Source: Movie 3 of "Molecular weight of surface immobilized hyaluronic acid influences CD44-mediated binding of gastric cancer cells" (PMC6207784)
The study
The authors coat tissue culture polystyrene with a layer of poly-L-lysine and then a crosslinked layer of hyaluronic acid (HA) of one of three molecular weights (6.4, 752 or 1500 kDa). They test how two human gastric cancer cell lines, AGS and MKN45, which express the HA receptor CD44, behave on these surfaces.

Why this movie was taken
It is one of ten live recordings used for single-cell motility, one per cell line and surface, including uncoated and poly-L-lysine-only controls. Here AGS cells are on the 1500 kDa (1.5 MDa) HA surface. It is a single greyscale transmitted-light view with no fluorescent marker, from an inverted microscope at 37 °C and 5% CO2. The methods give a 40X objective, one image per minute and 60 min of observation; the file has about 122 distinct frames, so its exact timing is unsure. No clock, label or scale bar is seen in the frames checked; the side bars are black padding.

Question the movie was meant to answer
How do individual AGS cells behave on this surface over the recording, and how much, if at all, do they move?

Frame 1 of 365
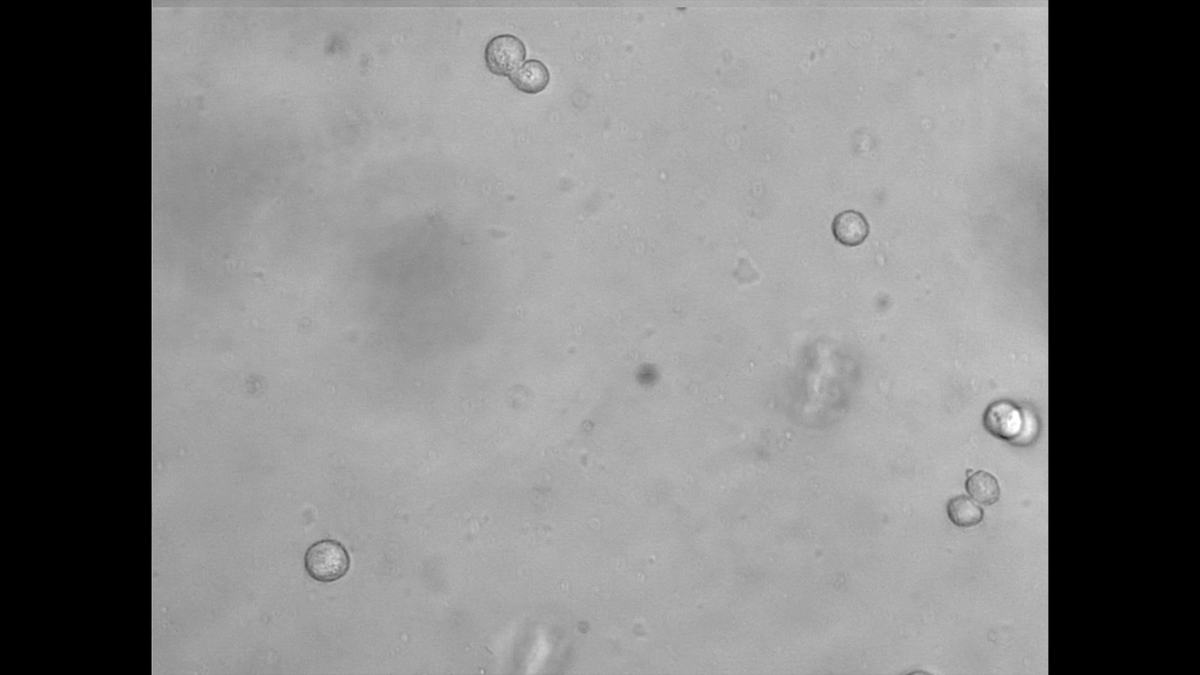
AGS gastric cancer cells have been placed on a crosslinked layer of 1500 kDa hyaluronic acid (HA), held to the plastic by poly-L-lysine. On adhesive substrates, epithelial cancer cells like these usually bind through integrins, flatten, and crawl by pushing out actin-rich lamellipodia while myosin pulls up the rear. HA gives integrins no direct ligand. It is bound by CD44, which links to cortical actin through ERM proteins, and a hydrated, negatively charged HA layer can also resist protein adsorption and spreading. The experiment therefore asks whether CD44–HA contact alone gives a cell enough grip to move.

At the start the cells have not spread. The two isolated cells are nearly perfect spheres with smooth, sharp outlines and granular cytoplasm, and no lamellipodium or trailing edge marks a front or rear, so cortical tension appears to outweigh adhesion. Other cells touch in pairs, either daughters of a recent division or cells that met and stuck; one frame cannot tell which. In the pair near the right edge, one partner lies out of focus, so it probably sits higher, resting on its neighbour more than on the HA. One cell of the pair just below carries a small surface knob, possibly a bleb. Whether any cell is anchored or merely resting is still unknown.

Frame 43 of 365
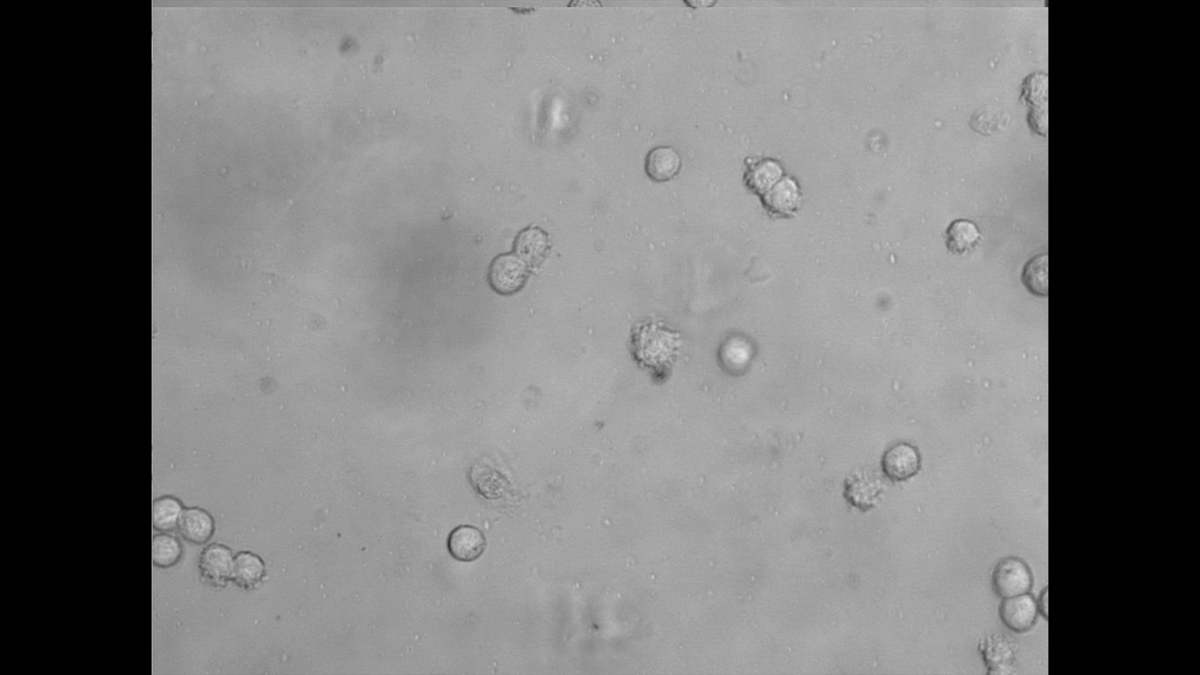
The AGS cells are still settling and being carried over the HA, not crawling. Cells touching the layer and cells above it all head the same way, toward the lower edge. The upper pair has gone about five cell diameters, fast at first and then slowing, while background specks shift by only about a third of a diameter. Unequal speeds between cells argue against stage drift alone. Residual medium flow probably pushes them, and its decay, or growing friction with the HA, would explain the slowing. The upper pair also pivots as a unit, so its cell–cell bond outlasts any hold on the surface.

New cells come into focus from above, and the blurred partner in the right-edge pair soon joined its neighbour's plane; it was still settling, not resting on it as I suggested.

Several cells have roughened. The isolated sphere on the right becomes knobbly nearly all round, suggesting blebs or small ruffles from an active cortex, but none has built a lasting leading edge. A faint, granular body without a sharp cell outline, probably a damaged cell, came in beside the upper pair and has travelled about ten diameters, twice as far as the pair. Its outrunning of the intact cells fits passive transport.

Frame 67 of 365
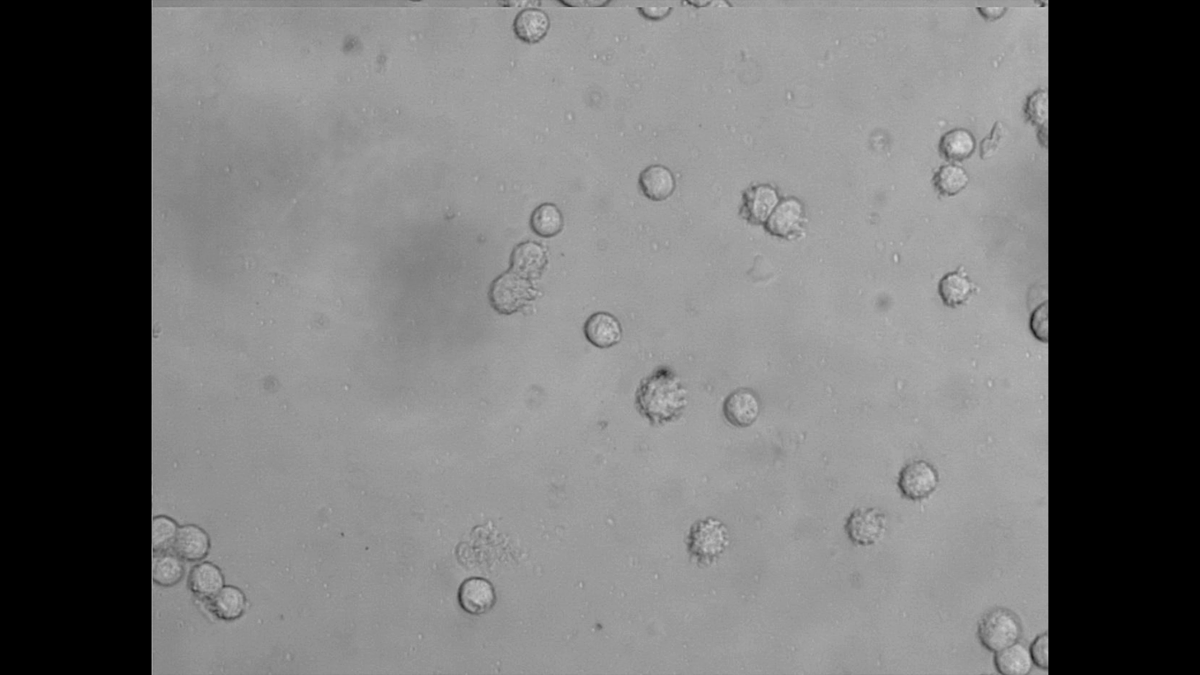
Individual AGS cells are still being carried over the HA, but more slowly and unequally: the lone smooth sphere and its neighbouring knobbly pair moved only about half to three quarters of a cell diameter, others one or more. Their shared direction still fits weak flow better than migration. The large knobbly cell passes across a dark speck without being held, but the speck looks out of focus beside sharp specks on the layer. It may lie below the culture surface, so it says little about how firmly the cell touches the HA.

Cells arriving from above came into focus as spheres, and one previously blurred cell moved quickly, then slowed once in focus, consistent with reaching the layer.

Cortical activity continues to change. The small cell near the right edge, already knobbly on one side, now carries tufts of short projections, and the central-left pair has grown irregular with a fringe of protrusions. These have not produced directed crawling. Meanwhile the faint body, briefly more compact, opens again into two pale vesicle-like lobes trailing granules, much as it looked when it first came in. It was therefore probably damaged before it arrived, rather than lysing here.

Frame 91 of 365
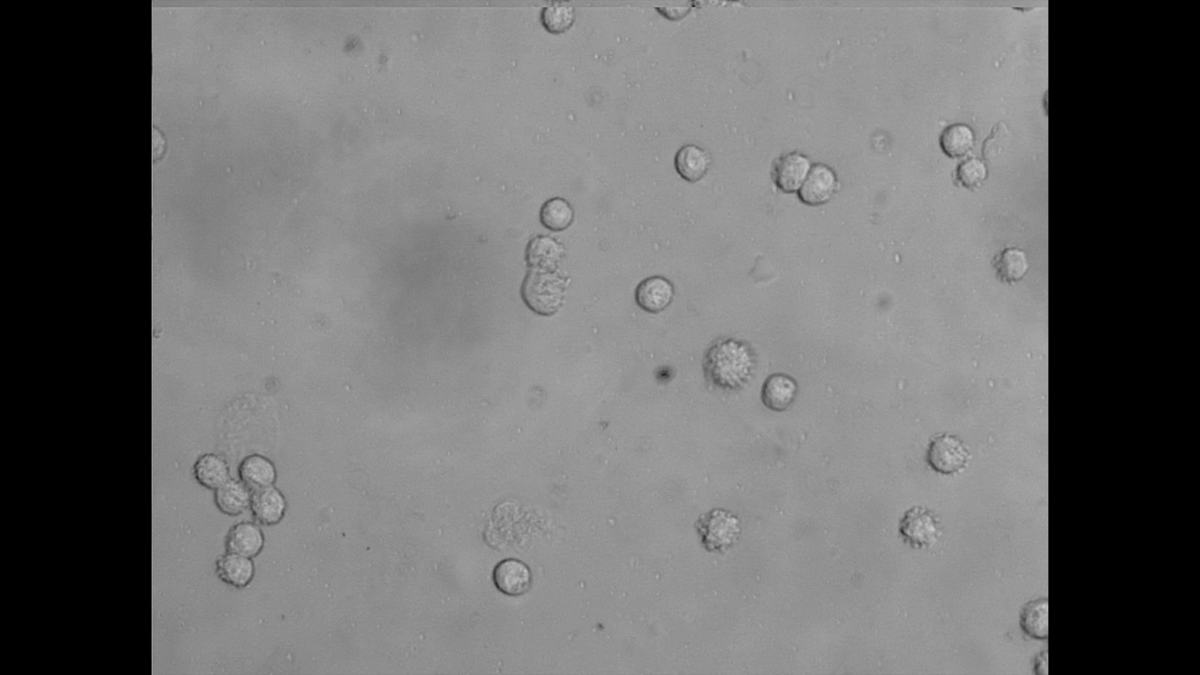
The AGS cells are still being carried, and the carrying force has changed direction. Downward drift died out, then nearly all of them, including the lysed remnant, turned toward the right and upper edges and sped up late in the interval. Cells steering independently would not turn together, so shifting medium currents, perhaps convection, fit better than the simple decay of one residual flow that I proposed.

The large knobbly cell moves with the others, about two diameters, and leaves the dark, defocused speck behind without any sign of being held there. The cluster at the left travels and turns together, so cell–cell bonds still exceed its grip on HA. Resistance varies, though: in the upper-right pair one cell barely moves while its partner swings around it, hinting at a weak local tether, whether CD44–HA or debris beside it.

The upper central pair has lost much of its fringe while a lower-right cell has grown knobblier, consistent with reversible blebs or ruffles. None has spread.

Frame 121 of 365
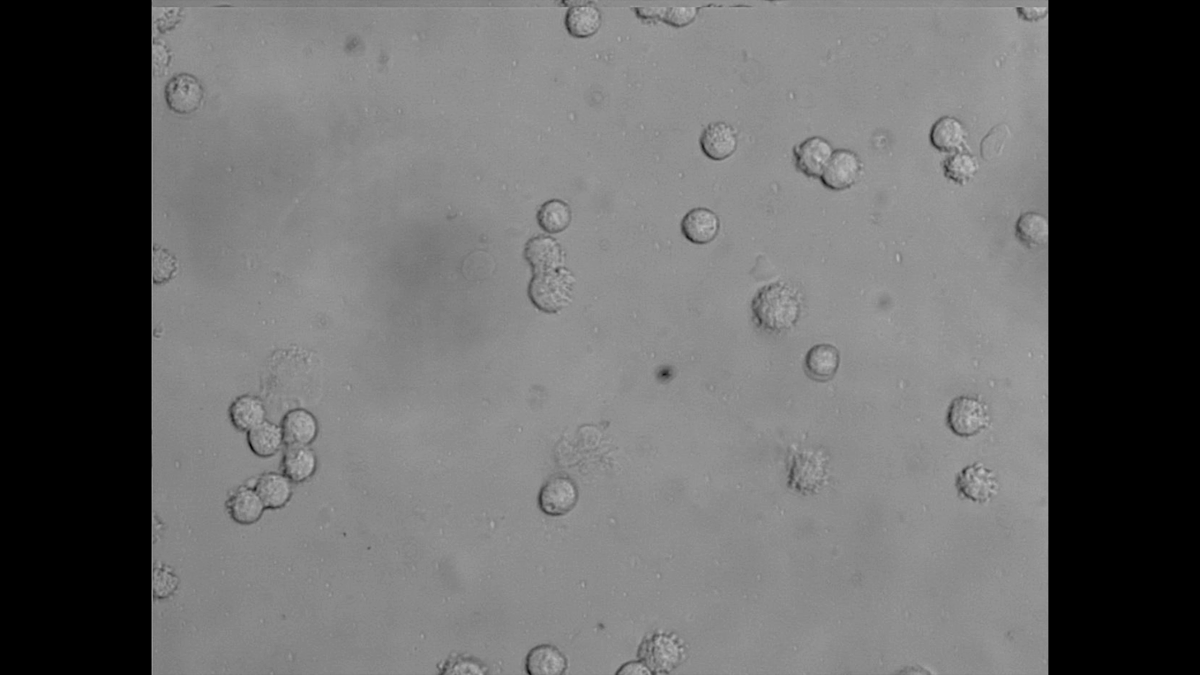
The AGS cells are still being carried together toward the right and upper edges, but grip now clearly differs between cells. Most have moved about one to three cell diameters, as have the lysed remnant and a second ghost-like one beside the left cluster, so this shared motion needs no cell motility. Several, including the large knobbly cell, slow late in the interval.

By contrast, the central pair and the small cell just above it hardly move, while a sphere less than three diameters away travels about two. The upper-right pair also stays nearly in place, along with the debris beside it. Local attachment, perhaps CD44–HA or sticking to a surface defect, probably resists the flow here, although none of these cells has flattened.

Protrusion alone does not give grip: the lower central knobbly cell becomes ragged, yet travels among the farthest. It may be ruffling vigorously or becoming damaged. The left cluster holds together but bends, its lower pair swinging as if on a hinge, so its cell–cell bonds are strong yet flexible.

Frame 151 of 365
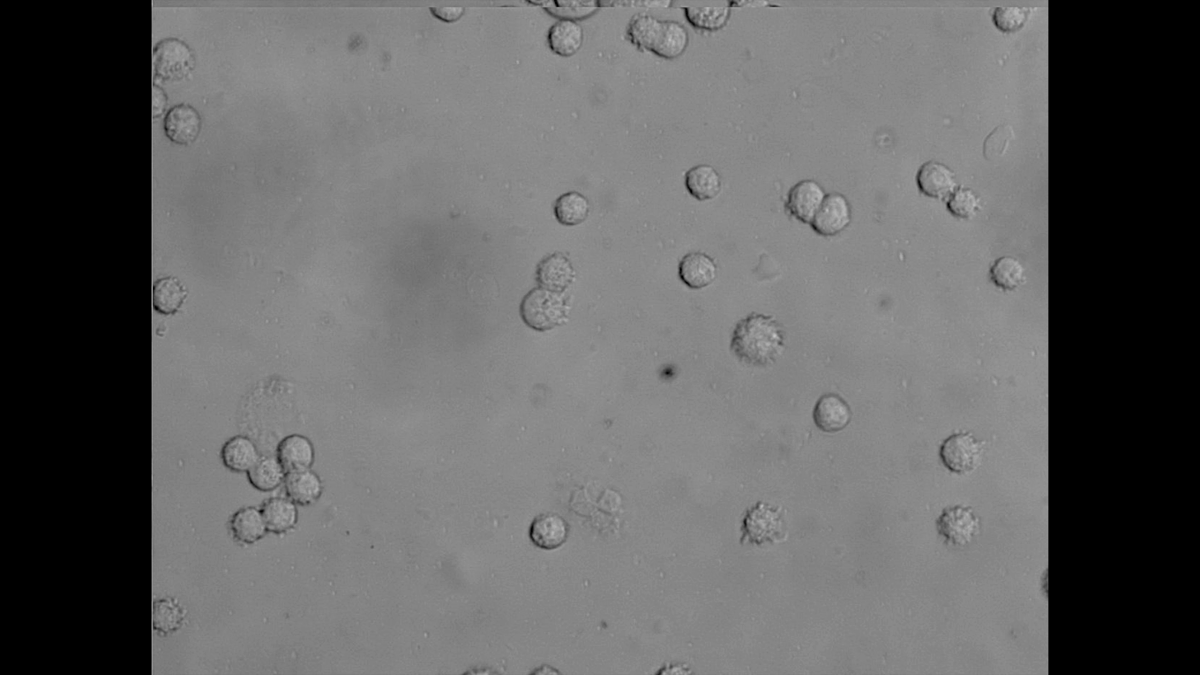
The AGS cells are still being carried over the HA, and the drive has reversed again: a brief push toward the right edge gives way to a shared movement toward the lower and left edges. Most cells travel about one diameter, as do both ghost-like remnants, while debris on the layer stays put. Changing medium currents still explain this best.

The upper-right pair now moves with the rest and leaves its neighbouring debris behind, so any tether there was weak or temporary. The central pair moves only about half a diameter while pivoting, still suggesting extra resistance. The small cell beside it is the exception: it creeps about half a diameter up and to the right as the others descend, opening a gap. This could be weak self-propulsion, but with no visible leading edge, a local eddy is equally possible.

The lower central cell sharpens into a compact, knobbly sphere, so its earlier raggedness was partly defocus, not clear damage. More spheres have roughened, yet none has spread.

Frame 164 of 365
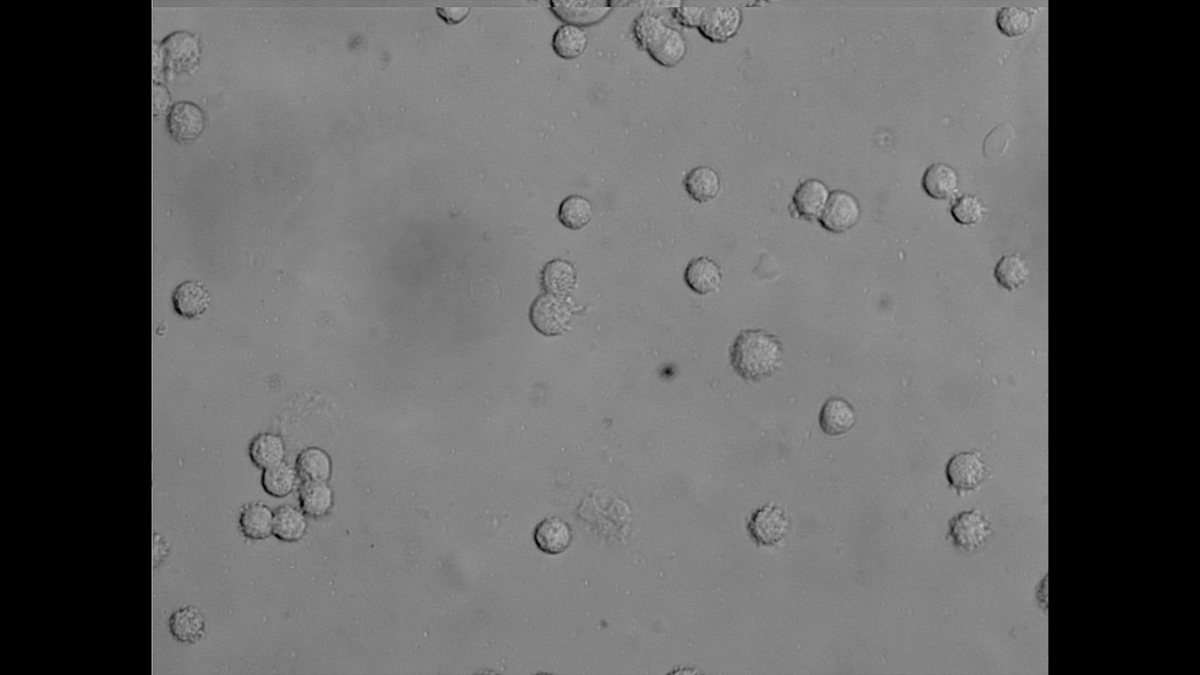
The AGS cells are still being carried rather than crawling, but the push is now weak and uneven. Cells near the left edge, including two lone spheres, slide about half a diameter toward the right, while most central and right-hand cells shift only slightly. The large knobbly cell is an exception: it drops about a third of its diameter early, then stalls. Debris stays fixed, so this is not stage drift; local medium currents and differing contact with the HA probably combine.

The granular remnant beside the left cluster travels about one diameter, farther than most of its living neighbours, so the movement here again needs no motor activity. The cluster's cells pivot around one another without separating, keeping their flexible bonds.

The small cell above the central pair does not continue its upward creep, which weakens the idea of self-propulsion. The pair's larger cell now has a thin projection, perhaps a filopodium or attached debris, with no sign of traction or spreading.

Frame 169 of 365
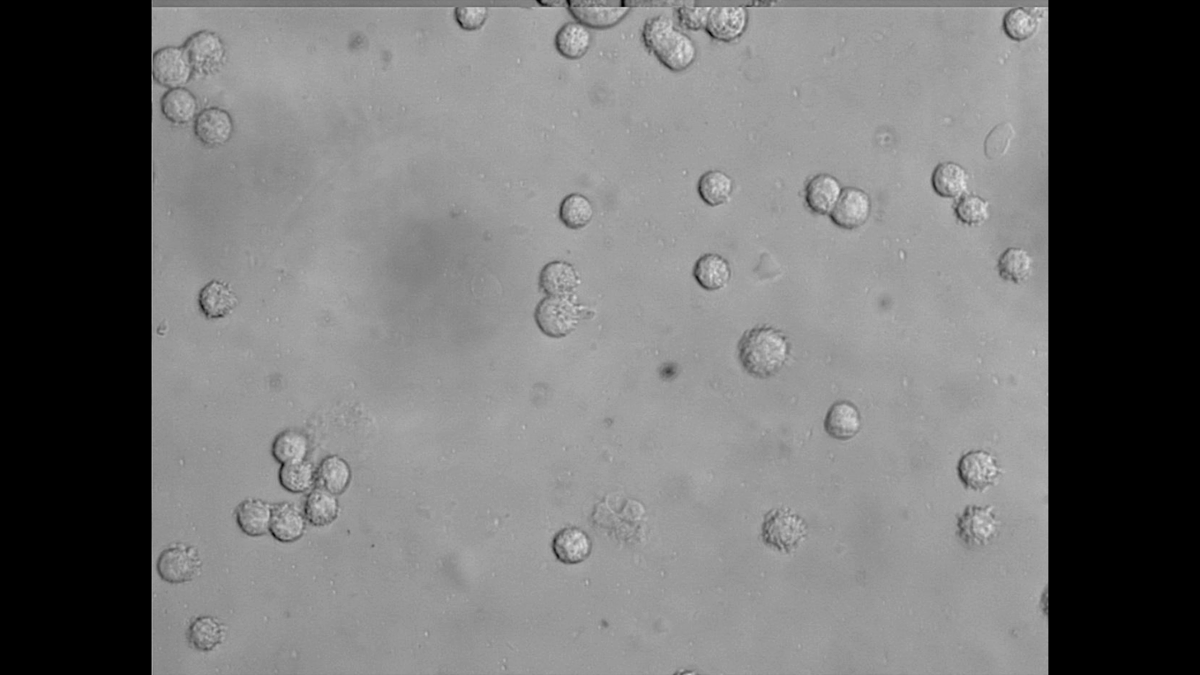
The AGS cells are being carried again, as the weak push of the last interval becomes a quick shared surge toward the right. It is strongest at the left, where lone spheres slide about two thirds of a diameter and new cells come in over the edge. Most cells farther right move only about a quarter to a third. The remnant beside the left cluster again travels about a full diameter while debris on the layer stays fixed, so a spatially uneven medium current explains this better than migration.

Grip still differs locally. The small central cell stays in place and the pair below it barely shifts, as in an earlier surge, which strengthens the case for weak attachment there, perhaps through CD44–HA. In the left cluster the lower pair holds still while its upper cells swing around it, so this pair may now be the anchored end of the hinge.

The central pair's projection moves with its cell, showing no sign of an anchored, pulling protrusion. No cell has spread.

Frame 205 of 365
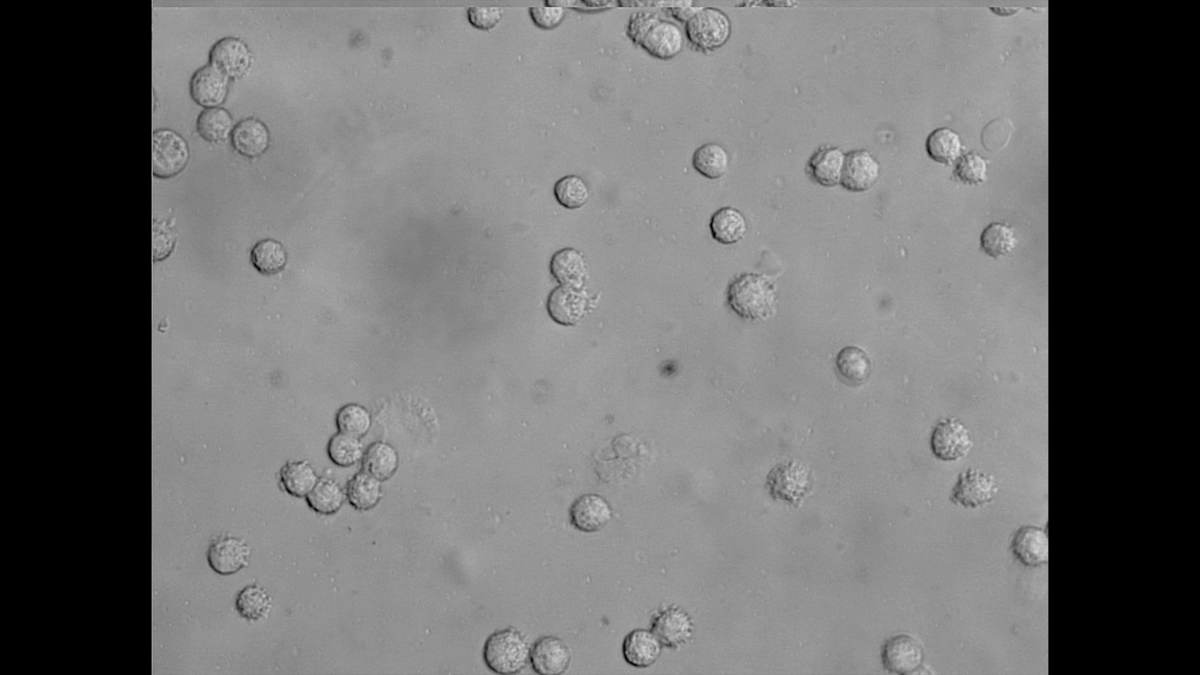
The AGS cells remain cargo: the push to the right fades and briefly backtracks, then an accelerating surge carries nearly all of them toward the upper edge. Most cells travel about one diameter and the central lysed remnant about one and a half, while debris on the HA stays fixed. Dead material outpacing living cells again points to medium currents, not crawling.

Grip is weaker than I suggested. The small central cell now rises about half a diameter, and the left cluster's lower pair moves about one and a half, so neither is firmly anchored. Only the central pair still lags, at under half a diameter. A lone sphere touches the triangular debris, then slides away without being caught.

The left cluster opens into an arc and folds back without breaking, confirming flexible cell–cell bonds. The central pair's projection disappears from its outline, then returns as a ragged tuft, through either rolling or protrusion turnover. Cells entering from the lower edge are round too; none has spread.

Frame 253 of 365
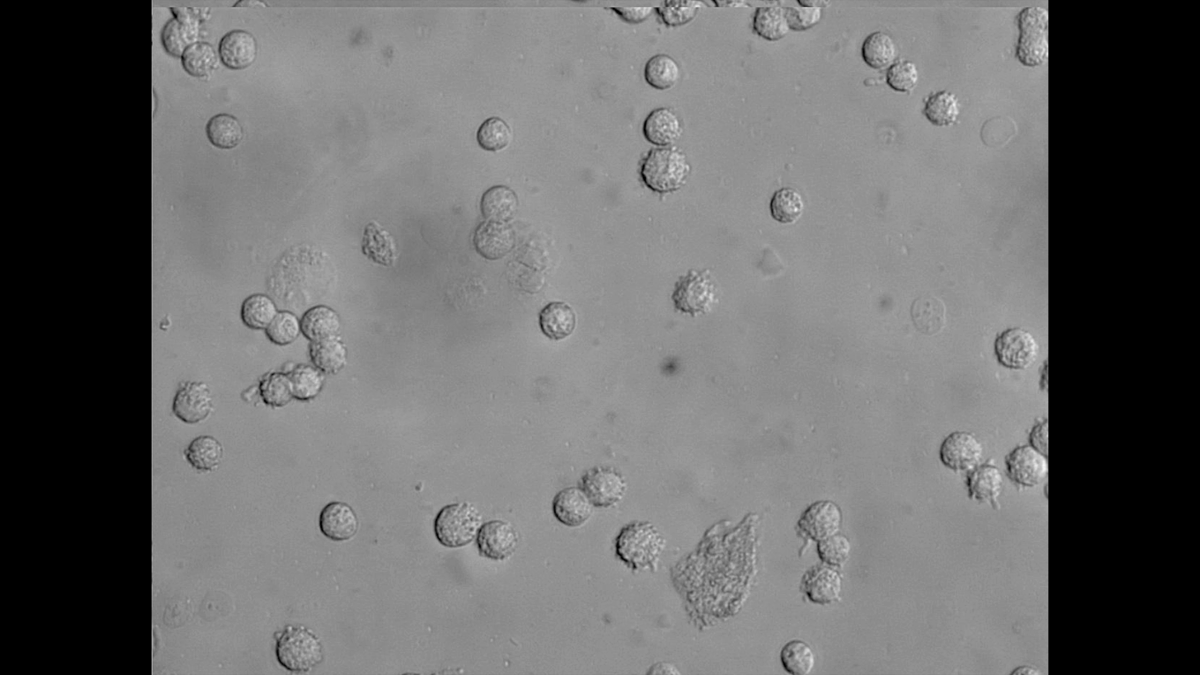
The AGS cells are still being carried, now in the strongest surge since the opening drift. It peaks in the third of eight images, at about one and a third cell diameters per image, then decays to a slow slide toward the left edge. Lower central cells travel about five diameters upward and the central lysed remnant slightly farther, while the triangular debris on the HA stays put, so medium flow remains the best explanation.

The central pair and the small cell above it lag again but still move over two diameters, so my suggested attachment is at most a weak, yielding drag. The pair also loses its ragged tuft, which left no anchor.

Flow also creates contacts: the large knobbly cell catches up with a sphere, and they travel on touching, so surface adhesion may form on collision. The left cluster nearly closes into a ring, then opens into a bent chain without breaking.

A large, flat, jagged body enters from below. Because it drifts with nearby cells, it is probably debris or a dead sheet, not a spread cell. The recognisable cells stay round.

